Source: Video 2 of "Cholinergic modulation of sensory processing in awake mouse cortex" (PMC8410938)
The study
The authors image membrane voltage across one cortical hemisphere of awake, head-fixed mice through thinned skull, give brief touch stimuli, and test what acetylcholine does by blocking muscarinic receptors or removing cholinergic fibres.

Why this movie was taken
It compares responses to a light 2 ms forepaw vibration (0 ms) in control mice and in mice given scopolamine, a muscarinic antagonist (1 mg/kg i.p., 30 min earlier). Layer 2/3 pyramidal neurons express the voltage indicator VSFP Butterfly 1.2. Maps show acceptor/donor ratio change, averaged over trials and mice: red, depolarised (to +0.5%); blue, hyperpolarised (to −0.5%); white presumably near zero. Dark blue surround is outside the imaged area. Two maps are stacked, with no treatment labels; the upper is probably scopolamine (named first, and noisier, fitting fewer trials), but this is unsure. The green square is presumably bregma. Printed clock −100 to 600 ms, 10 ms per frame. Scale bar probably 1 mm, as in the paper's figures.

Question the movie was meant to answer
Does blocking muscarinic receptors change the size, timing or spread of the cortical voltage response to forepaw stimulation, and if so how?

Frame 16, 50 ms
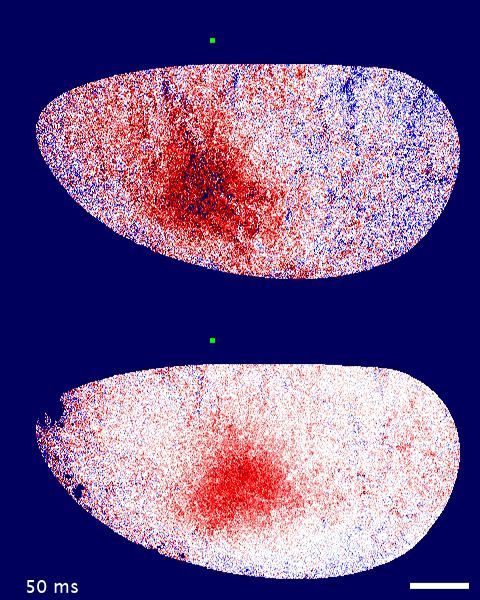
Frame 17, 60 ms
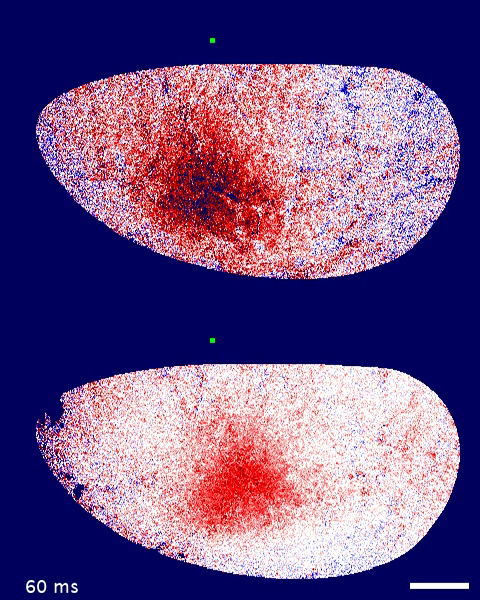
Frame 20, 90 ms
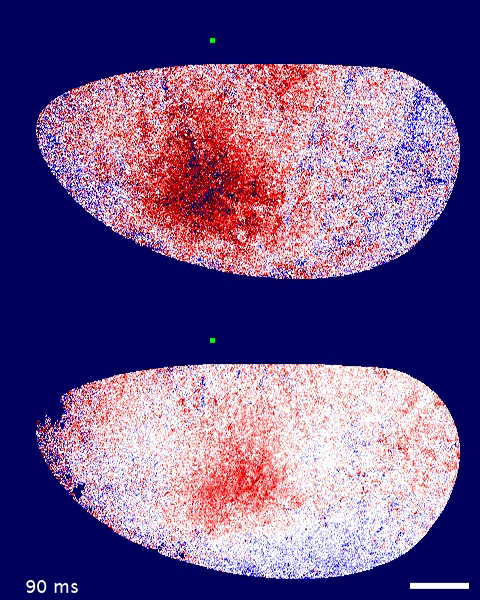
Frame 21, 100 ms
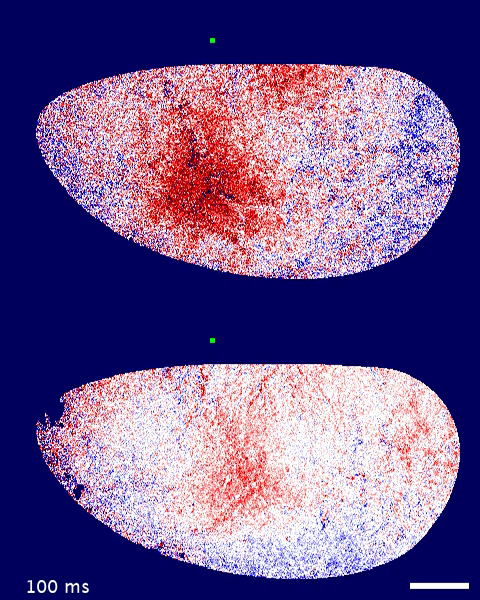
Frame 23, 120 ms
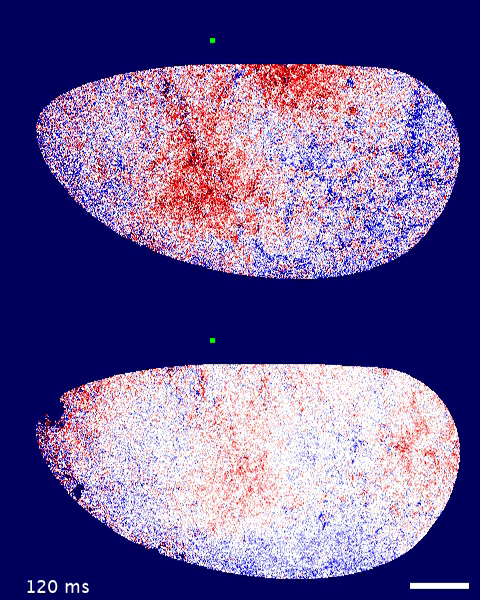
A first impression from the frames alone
Surround of the forepaw response has opposite sign in the two maps, then becomes negative late in the upper one. Seen: at 80-100 ms the lower map has a weakly hyperpolarised lateral band while the same strip is depolarised in the upper map, which shows a negative rim band only around 120-140 ms. Simple scaling of the lower response would make a larger negative surround, not a positive one. Inference: if upper is scopolamine, muscarinic block may weaken or delay surround suppression, or let horizontal excitation mask it. The offset between foci could bring the strip closer to the upper focus and mimic this.

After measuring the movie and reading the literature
Whisker cortex flips sign under scopolamine: already reported
After a paw tap, neighbouring whisker cortex turns negative in untreated mice but is briefly positive, then strongly negative, in the scopolamine average; the paper already reports this, it rests on 17 drug trials in six mice, and the difference in sign disappears when the maps are compared at the same stage of the main response.

Per-mouse alignment, statistics and inhibitory-cell recordings could not be done, so every cause below is inference.

A paw tap depolarises forepaw cortex, and in untreated mice the neighbouring whisker cortex soon turns negative. The first reader saw opposite signs in this lateral strip. In the single scopolamine map against its single control map this is correct: at 80 and 90 ms the upper strip is +0.18 and +0.14 (units of 0.5% ratio change), the lower -0.07 and -0.11. The upper crosses zero near 110 ms and is lowest at 190 ms. Fig. 3d shows that the upper map is scopolamine. In two other movies the strip is negative in 3 of 3 paw maps, including lesioned mice.

Several measurements narrow it. The scopolamine strip had drifted to +0.07 to +0.09 by 0-10 ms; rebased, it is only +0.10 and +0.06, and negative by 100 ms. In 222 overlapping test discs in the same map, 25% of late and 9% of pre-stimulus intervals rise as much as 0.08. The average has 17 trials in six mice, and one mouse looks much more depolarised laterally than the other five (by eye). The later negativity is widespread, not a rim.

The first reader's own refuting test was partly run. Aligning each map to its focus leaves the sign difference: the ring 1.5-2.5 mm away is +0.17 against -0.04 at 80 ms. Matching the stage or amplitude of the falling focus removes it: both strips are negative, the upper more so. The upper strip peaks at 70 ms against 40-50 ms in the four other paw maps and begins to fall at 90 ms against 60-70 ms. I favour a larger, broader, slower whole response (45%) over mainly sampling (35%) or a specific loss or delay of surround inhibition (20%). Colour clipping and focus offset do not explain the strip.

This is not new. The Results say that the normal forepaw-evoked hyperpolarisation of barrel field 'became a fast depolarisation', then a longer, larger hyperpolarisation. Fig. 3f plots it, with early p = 0.058 and late p < 0.0001, and the Discussion proposes loss of muscarinic feed-forward inhibition and disinhibition. Nearest outside work opened: macaque V1 with local scopolamine, where strengthened lateral interaction was the hypothesis, and slices where cholinergic speeding of lateral inhibition was nicotinic. What remains is caution about drift, trial number and stage of response.

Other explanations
1. Weakened or delayed surround inhibition. For: the strip falls 20-40 ms later than in the 4 other paw maps, and steepest fall is at 100 against 70 ms. Against: the focus is slow too, both strips are negative at matched stage, the later negativity is larger, and lesioned mice keep the negative strip. Masking of normal inhibition by spreading excitation is equally untested; the later fall gives no support for inhibition starting on time. Likelihood 20%.
2. Sampling: few trials, drift, one mouse. For: points above. Against: sign survives rebasing at 80-90 ms, and the paper's larger barrel-field trace has the same shape. Likelihood 35%.
3. Focus offset. Rejected at map level: the strip (x 293, y 199) is nearer the lower focus centroid (229,122) than the upper (204,125), and the difference remains in focus-aligned rings.
4. Colour clipping in the strip. Rejected: overflow 0.2% or less; means, medians and signed fractions agree.
5. Hidden movement or arousal. Movement gives widespread depolarisation mostly after 100 ms (Suppl. Fig. 2), later than this signal; trials were screened. Small effects untested.

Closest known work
PMC8410938 (source, opened): the same sign change in the same data. What is left as new is only the cautions: drift, background size and stage-matching.
PMC8052350 (opened, passages): macaque V1; tested whether muscarinic block strengthens lateral interactions; its abstract begins to report a result 'Contrary to our hypothesis', and scopolamine showed no drug-by-flanker interaction in the example neuron. Same question; differs in species, area and spikes not voltage maps.
PMC6173769 (opened, passages): acetylcholine speeds Martinotti lateral inhibition through nicotinic, not muscarinic, receptors, in slices; speaks against that muscarinic route.
PMC7927912, PMC6086870 (search openings only, not opened): nicotinic disinhibition in barrel cortex; mesoscopic voltage imaging of whisker responses.

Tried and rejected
My own earlier reading that the strip starts to fall at the same time in both maps: measured, and wrong (90 against 60-70 ms). A sign difference after stage-matching: absent. Clipping in the strip and focus offset as causes. A specific late rim. Reproduction by cholinergic lesion: absent. Per-mouse tests not possible; Suppl. Fig. 4 judged by eye.

